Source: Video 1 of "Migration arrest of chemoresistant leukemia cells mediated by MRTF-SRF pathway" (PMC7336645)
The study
The authors transplant mouse acute myeloid leukemia (AML) cells, line C1498, intravenously into wild-type C57BL/6 mice and film them in the bone marrow of the living animals, before and after chemotherapy.

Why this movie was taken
It is part of the basic description of the model; no drug treatment is mentioned. Marrow of the parietal (skull) bone was filmed by two-photon microscopy in different disease phases, defined as early (days 7-13 after transplantation), middle (days 14-20) and late (day 21 onward). The companion still figure uses days 10, 18 and 27; the exact days in the movie are not stated. Green, AML cells (EGFP); red, blood vessels (injected Alexa Fluor 594 isolectin); blue, bone tissue (second harmonic generation). One panel is shown at a time; first and last frames show different fields, so the phases are probably played one after another, with the clock restarting. Printed clock: 0 min in the first frame, 120 min in the last. Scale bar 50 µm.

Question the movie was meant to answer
Where are the AML cells relative to vessels and bone, and do they move, in each disease phase?

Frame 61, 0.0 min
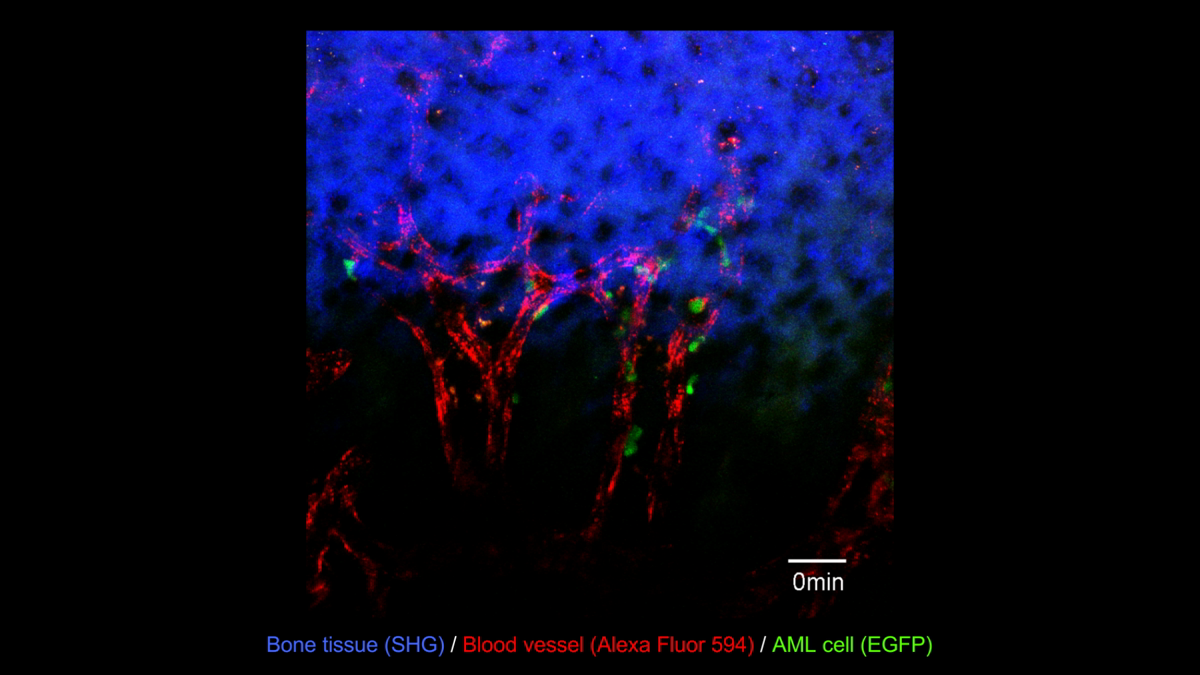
The skull marrow is a soft blood-forming tissue enclosed by bone and threaded by thin-walled vessels, through which circulating cells enter and mature blood cells leave. Here, collagen in the bone matrix produces the second harmonic signal, and isolectin binds sugars on the endothelial surface, outlining branching vessels that run from the bone margin into the cavity. The many small dark gaps in the bone are probably osteocyte lacunae, with larger ones perhaps vascular channels. The cavity between vessels probably looks empty because normal haematopoietic cells carry no label.

The injected C1498 cells must lodge here from the blood, and the movie asks where they settle and whether they move as disease advances. The opening title gives this as the early stage, day 10, and the leukemia burden is low: roughly two dozen EGFP-positive cells are visible, single or in small groups. Most lie against or very near vessels around the bone-marrow border, as expected if they lodged near where they left the blood or are held by perivascular signals, though one plane cannot show whether they are inside or outside the wall. Many are rounded and roughly 10 µm across, while a few are elongated, which may mean crawling or squeezing along a vessel. Some cells show both signals because they overlap a vessel; the small double-labelled spots in a bone cavity and between vessels are more likely autofluorescent or lectin-laden phagocytes.

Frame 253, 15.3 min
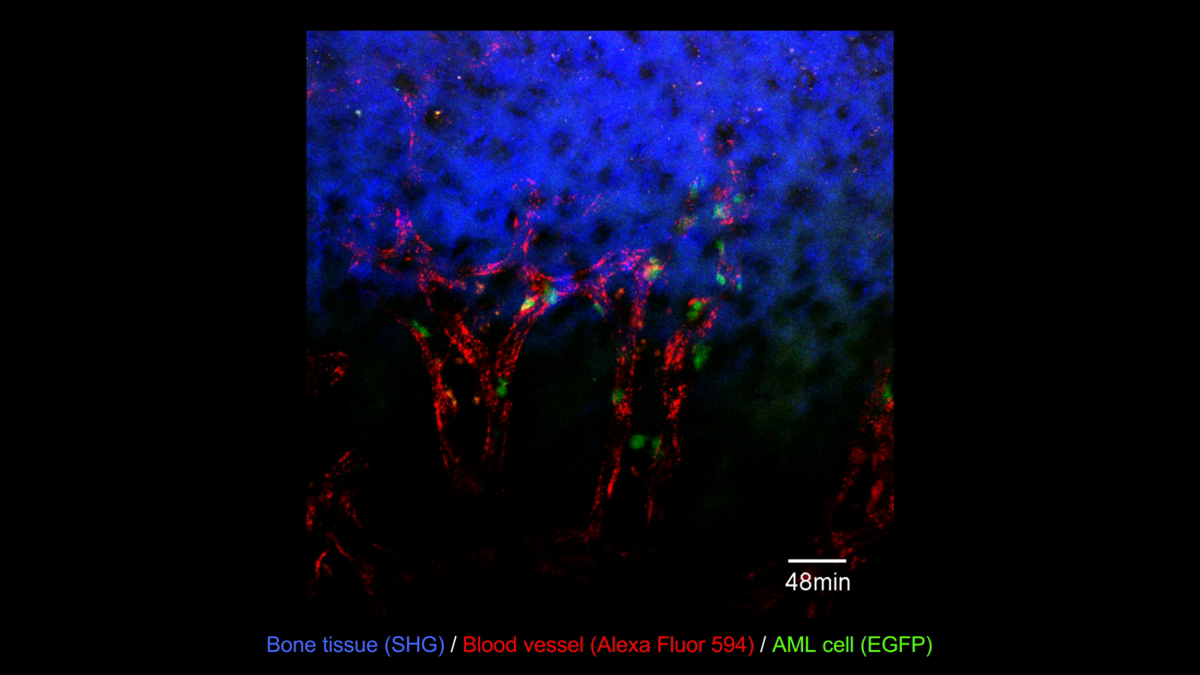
The AML cells are motile in this low-burden marrow, alternating between lingering and crawling while mostly staying close to vessels. By the printed clock, 48 min have passed. The cell at the far bone margin shuttles within about 16 µm, rounded and then stretched, for roughly 30 min. It then leaves the bone margin and can be followed at every 3 min step, dimmer and often elongated, across the gap and onto the neighbouring vessel. It covers about 85 µm in 18 min, a little under 5 µm/min.

Such shape changes and speed suggest actin-driven amoeboid crawling. Free cells in flowing blood would cross the field within seconds, so these cells are adherent or outside the vessels. Cues from perivascular cells might guide them, but this movie does not test that; in an MLL-AF9 mouse model, early AML cells were also highly motile, and blocking CXCR4 did not slow those in the marrow (PMC6446728). Motility is uneven: one rounded cell beside a vessel near the bone border holds its place for the whole 48 min, while deeper cells shift between two vessels.

The vessel layout is stable. The isolectin signal fades by about a sixth, but so does the bone signal, which cannot bleach, so most of this is probably optical rather than lectin uptake or vessel loss.

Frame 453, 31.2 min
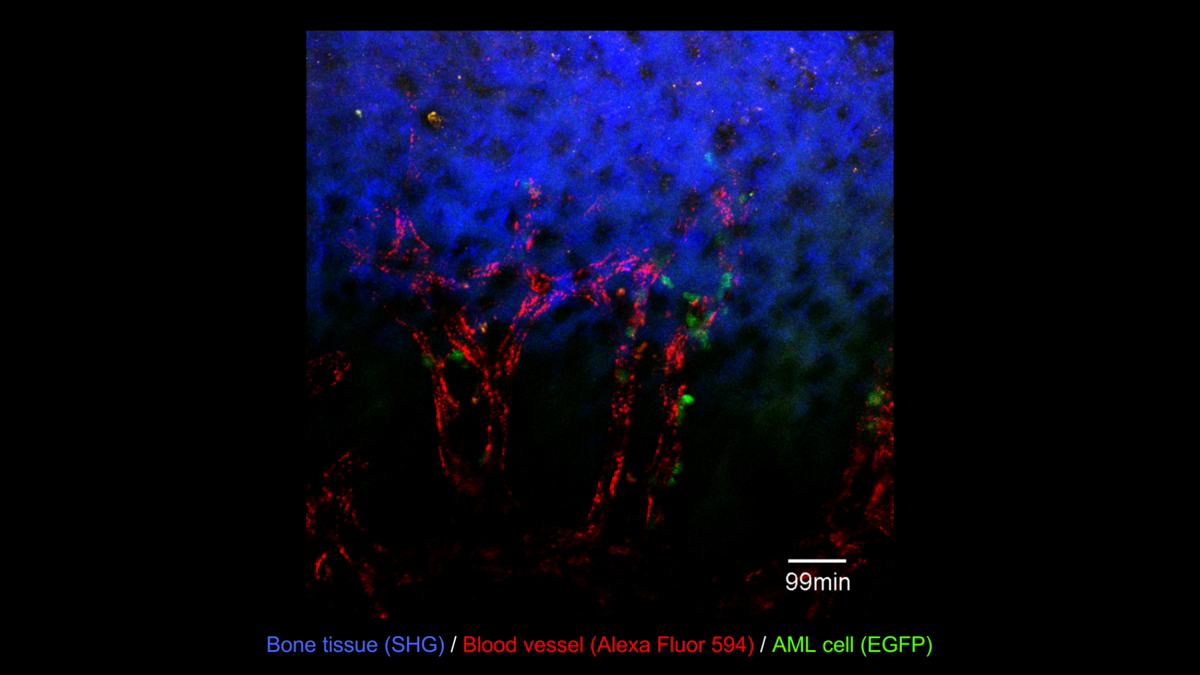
The AML cells keep redistributing along a stable vessel network, alternating between lingering and crawling. Between 48 and 81 min, one or two cells at the central vessel junction on the bone border change shape, and one appears just off the wall. The junction then clears because a cell crawls out of it along a vessel into the bone, roughly 25 µm between 81 and 93 min, dimming as it goes. At the next bend, cells stay for about half an hour, round and then stretched. After 81 min a pair leaves together and then separates: one stops beside the wall, while the other crosses about 45-50 µm in 18 min, near 3 µm/min, to join cells gathered by the neighbouring vessel. This probably reflects repeated adhesion and release under local cues, not fixed anchoring.

Some cells enter the spaces between vessels, including one that crosses inside the vessel fork between about 66 and 81 min, so contact with the wall is not continuous. The visible number stays low, with no clear division, so the local clustering is better explained by movement than by growth. The small double-labelled spot in a bone cavity stays fixed throughout, which still fits a phagocyte or autofluorescence.

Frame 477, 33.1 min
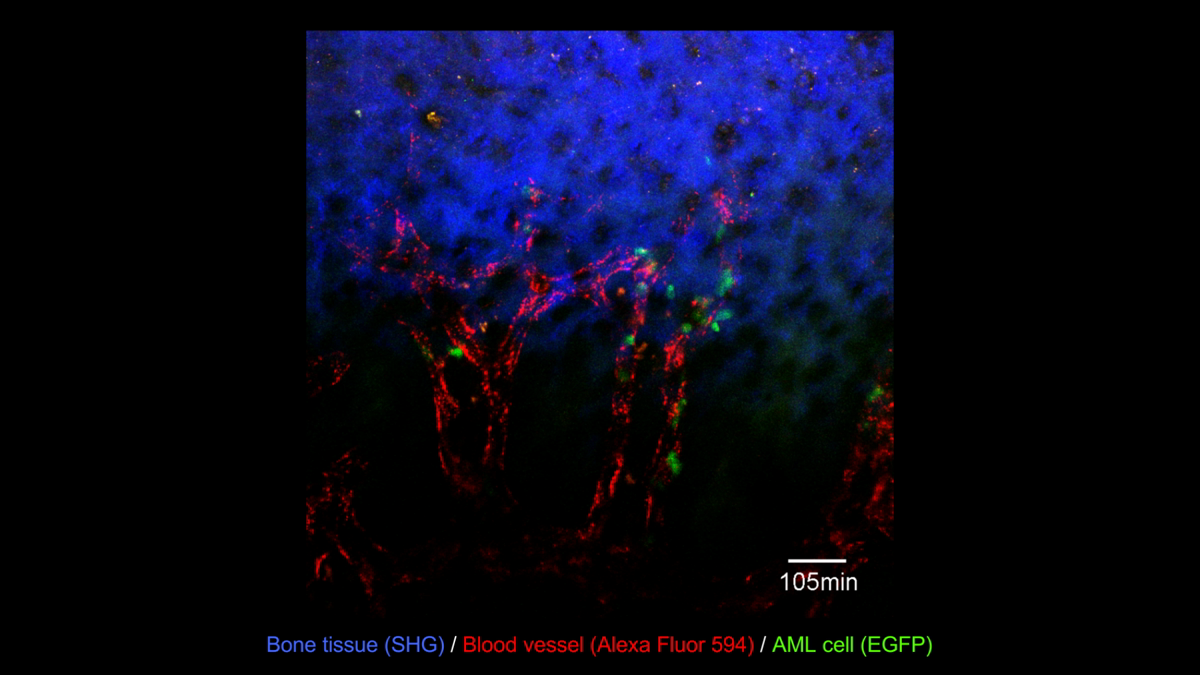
The AML cells near the bone border loosen their cluster within 6 min, showing that the grouping was temporary. At 99 min several EGFP-positive cells sit close together beside the neighbouring vessel, draw closer by 102 min, and by 105 min are spread as separate cells over about 30 µm. This fits individual amoeboid crawling with weak cell-to-cell attachment, and argues against a clone growing in place.

The vessel bend that the earlier pair had left is occupied again: a dim cell lies on its wall at 102 min, and a brighter, flattened one at 105 min. The cell that had stopped just off the wall remains visible there throughout, so the newcomer is a different cell, arriving along the vessel or from another depth. Deeper along the vessel beside the cluster, one cell dims and lengthens while another about 50 µm away brightens. The second was already there, faint, at 99 and 102 min, so these are two cells changing shape or depth, not one transfer. The vessel walls thus seem to be repeatedly used contact sites.

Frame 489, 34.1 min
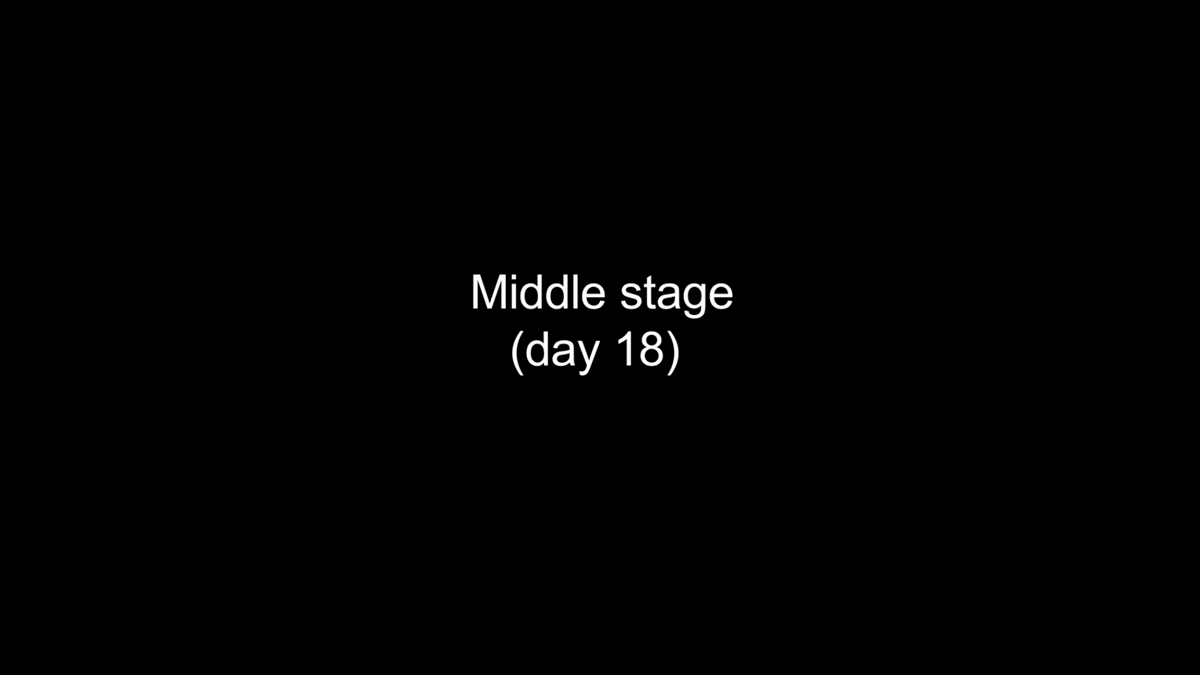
No tissue is in view: a title card marks a jump to the middle stage, day 18, so the disappearance of the AML cells and vessels is a cut, not a biological event. The preceding low-burden marrow was titled early stage, day 10. In its last view that marrow, whose recording stops at 105 min on the printed clock, still held few AML cells, mostly on or near vessels around the bone border.

Eight days of disease separate the two recordings, time enough for leukemia cells to divide repeatedly, whereas under two hours showed mainly crawling. If the cells have multiplied and filled the marrow, the next field should show more of them away from vessels, and crowding might restrict their movement; neither is shown yet. The next field is probably a different site or animal, so individual cells cannot be followed across the cut.

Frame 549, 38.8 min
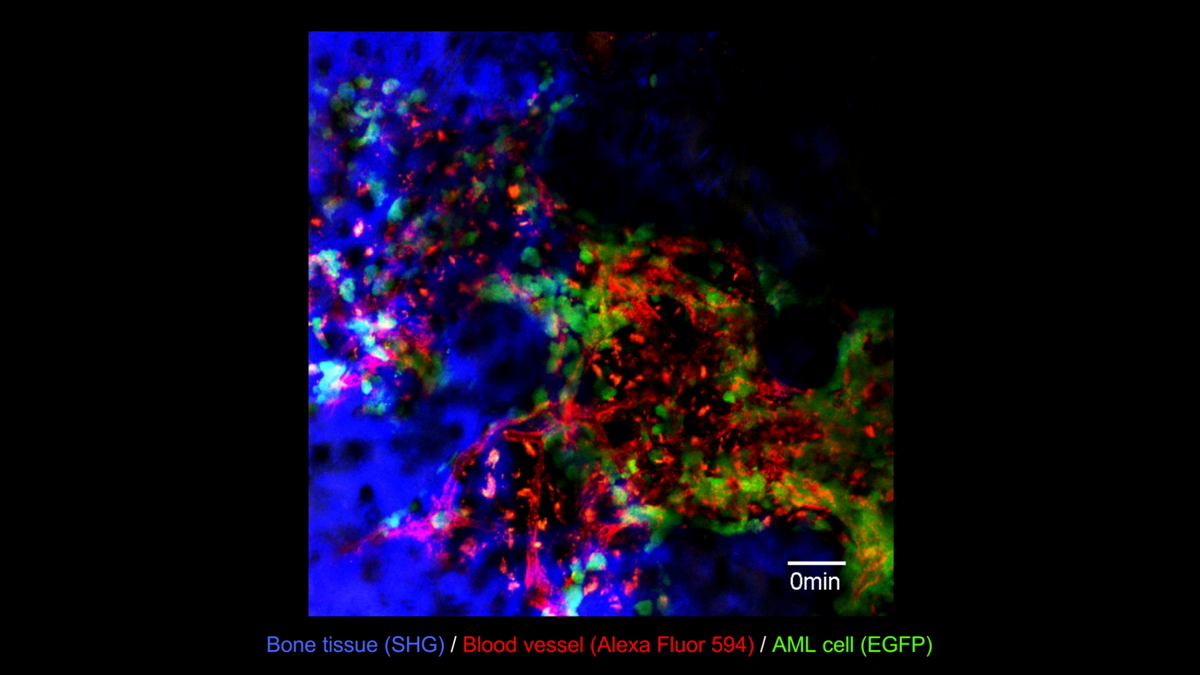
By day 18 the AML cells have colonised this marrow heavily but unevenly. Well over a hundred EGFP-positive cells are visible, against about two dozen in the early field. Repeated division over the intervening week is the likeliest cause, perhaps with further seeding from blood, although this is a different field and no division is seen.

The cells pack into near-continuous bands along the bone margins and around vessels, while smaller groups occupy pockets within the bone. Infiltration therefore seems to spread outward from the perivascular and bone-border sites used earlier. The expectation of a filled cavity is only partly met: the central marrow and the pocket beneath the branching vessel contain few AML cells, so unlabelled normal haematopoietic cells probably persist there. Scattered isolectin-bright bodies in these areas are probably phagocytes that have taken up lectin, or vessel fragments cut by the plane.

Vessels still branch through the infiltrated tissue. The clock restarts at 0 min, so whether crowding slows the cells cannot be judged yet.

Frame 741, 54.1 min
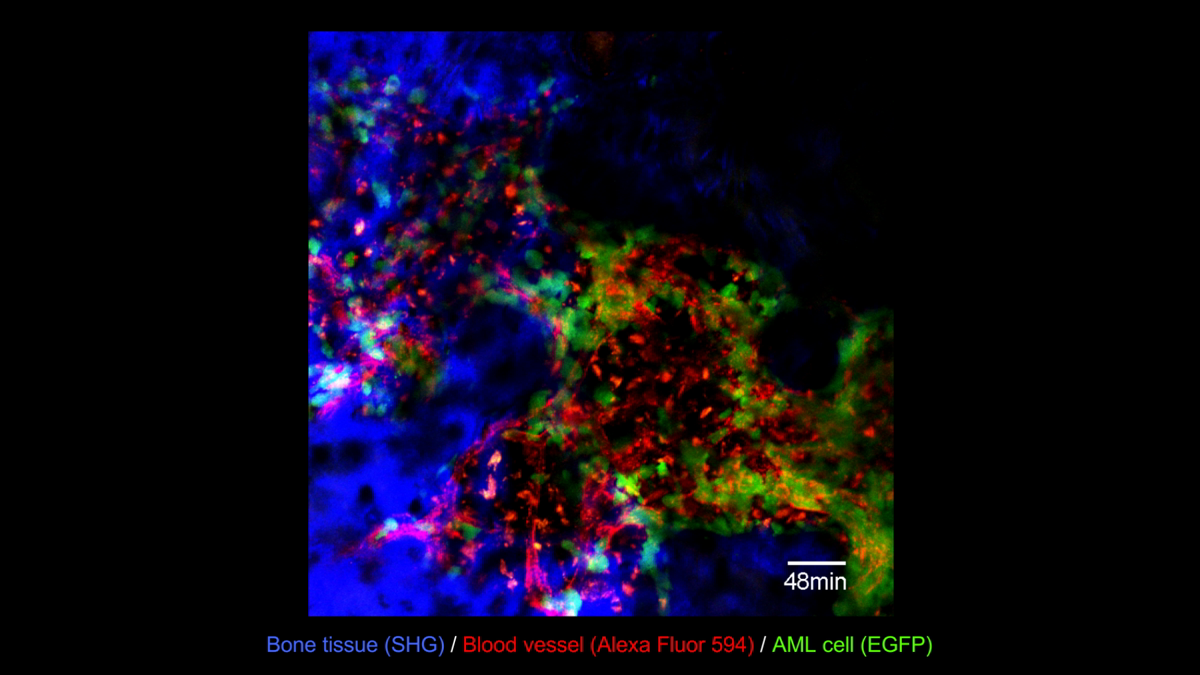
The AML cells at day 18 remain active, but over 48 min they mostly rearrange locally, and the overall pattern of infiltration holds. In the bone pockets, cells elongate and round up again within minutes, and one neighbouring pair repeatedly joins and separates without leaving its site. A rounded cell near the bone island stays put throughout, so motility is still uneven.

At the far side of the central marrow, cells send out a tapered strand along a vessel: absent at 0 min, it reaches about 35 µm by 14-20 min, and its tip then advances and withdraws repeatedly while its base stays. This suggests that the vessel serves as a contact track. EGFP in this far band rises by nearly half over the interval. Cells also fill gaps between the upper vessel and the bone, and others come to cover the vessel junction that was nearly bare at 0 min, although a small change in depth could contribute.

Crowding or stronger retention by neighbours and niche signals may limit travel, but dense packing also hides individual paths, so slower crawling is not established. The central marrow remains sparsely infiltrated, and no division is evident.

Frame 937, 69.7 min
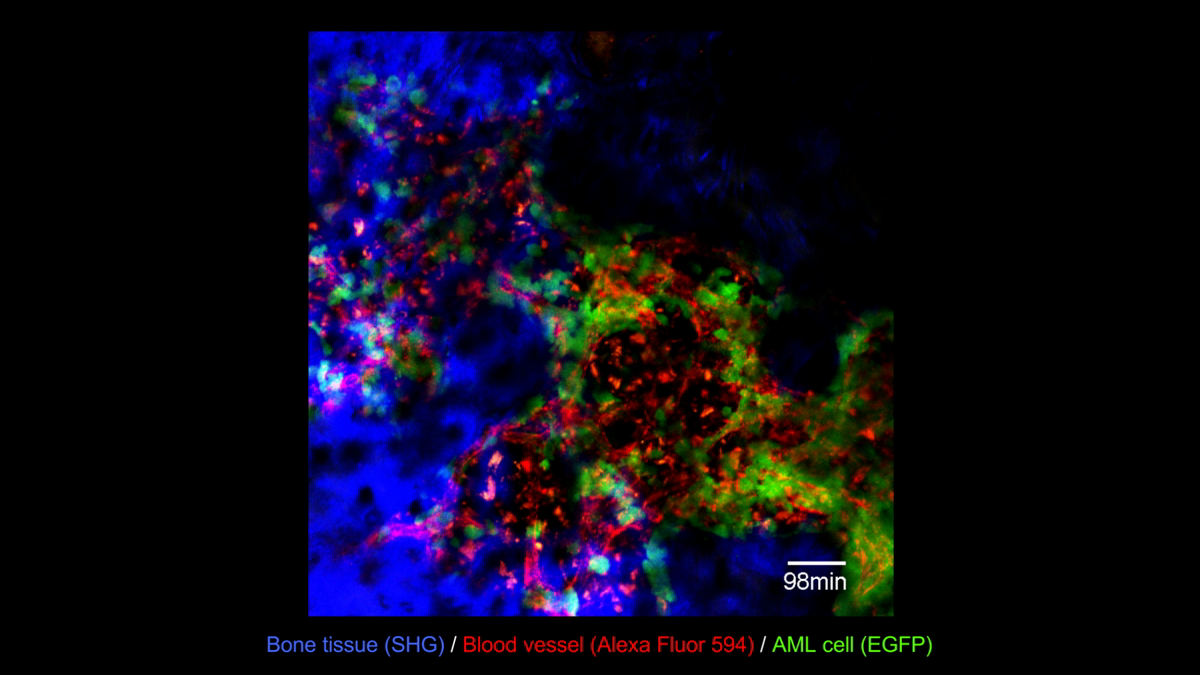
The AML cells at day 18 keep changing shape and partners while mostly staying within the infiltrated bands. At the vessel junction above the lower bone, bright cells that were separate at 48 min touch in a stretched streak by 56 min, then appear more compact. EGFP-bright cells remain within about 20 µm of this spot until 88 min, and by 98 min the group on its marrow side has gone while cells line the vessel. If these are the same cells, their net travel is well below the fastest early-phase crawling, which fits local confinement, although lingering also occurred then.

The strand along the vessel at the far side of the central marrow thickens after about 50 min and persists, its tip still lengthening and shortening. The rounded cell near the bone island holds its place until about 78 min, then stretches and shifts by some 7 µm, so even a long-settled cell can become active again. EGFP in the bands above and beside the central marrow rises by about a fifth while the central marrow stays sparse. The bands therefore seem to thicken at their existing sites, probably by cells crawling in, though a small depth change cannot be excluded and no division is evident.

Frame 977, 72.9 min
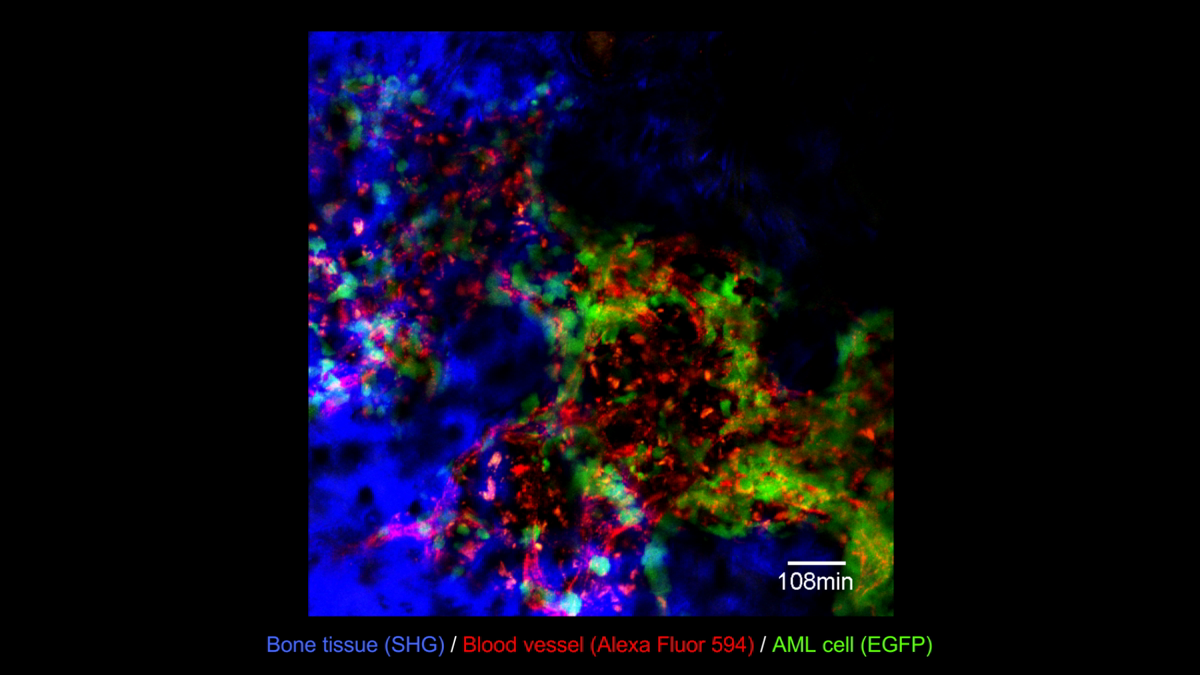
The AML cells at day 18 keep making small local moves between 98 and 108 min, and a few occupy the edges of the sparsely infiltrated central marrow. An EGFP-positive cell, dim beside the far vessel band at 98 min, stands clear of it by 100-102 min as a rounded cell roughly 10 µm inside the marrow, then stretches along the band's edge by 106-108 min. Another is clear by 100 min at the bone margin beside the vessel junction. Both stay near these sites through 108 min, so they are not passing blood cells. The bone signal is steady meanwhile, so crawling out of the band or from a neighbouring depth fits better than a focus change; no dividing pair is seen.

A few small EGFP-positive bodies also become clearer in the marrow between the junction and the lower infiltrate. This may be how infiltration extends, with individual cells leaving the crowded bands, but ten minutes cannot show whether they settle. The bright cell at the band's outer side becomes more irregular without leaving, consistent with actin-driven probing in place. The main bands hold, again fitting local confinement.

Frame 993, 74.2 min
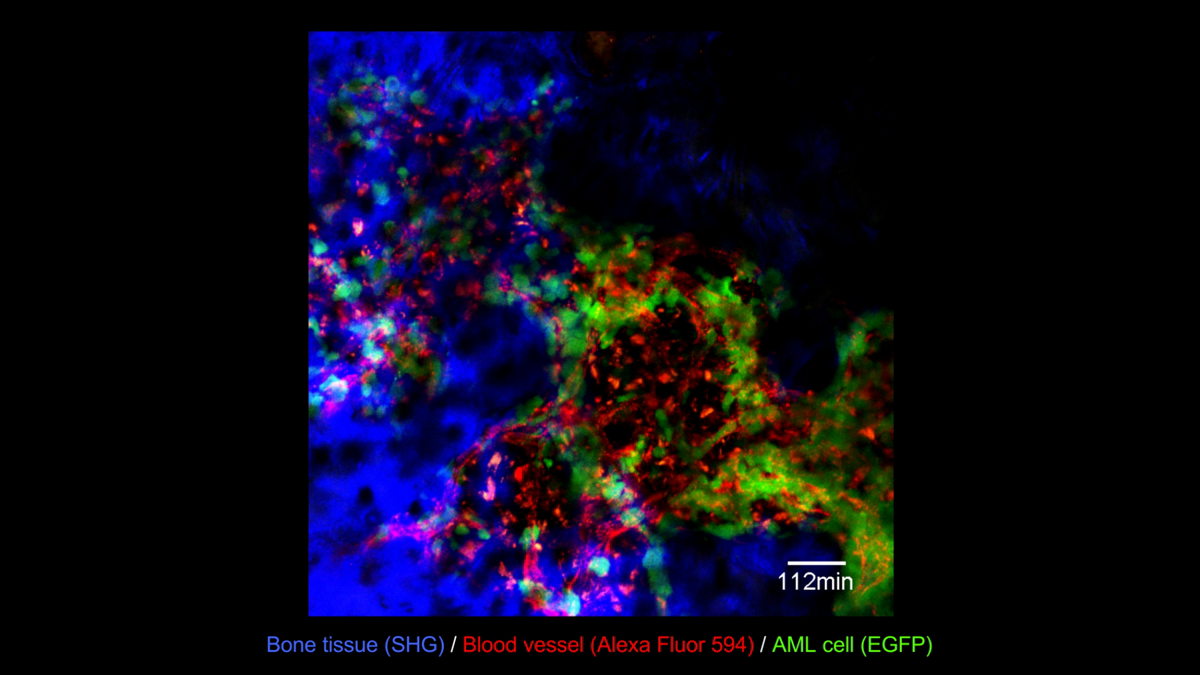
The AML cells at day 18 make only small adjustments between 108 and 112 min, and the infiltrate keeps its shape. The stretched cell that had stood clear of the far band now leans back to touch cells in it, so leaving the band may be brief probing rather than settlement. Rounded cells near the lower bone hold their places, though four minutes is too short to call them immobile. A small EGFP-positive body in the sparsely infiltrated pocket beneath the branching vessel barely moves; at about 6 µm it may be only the tip of a cell or a fragment.

At the outer side of the vessel band, the bright irregular cell gives way to a dimmer, broader group, and faint rounded cells become clearer just outside it. An elongated cell also becomes clearer in the central marrow. The tapered strand along the far vessel, whose tip had drawn back by 108 min, extends again. At 110 min the bone signal briefly jumps by a fifth and is mostly back by 112 min, a short depth step that could explain some of these simultaneous changes. No division is evident.

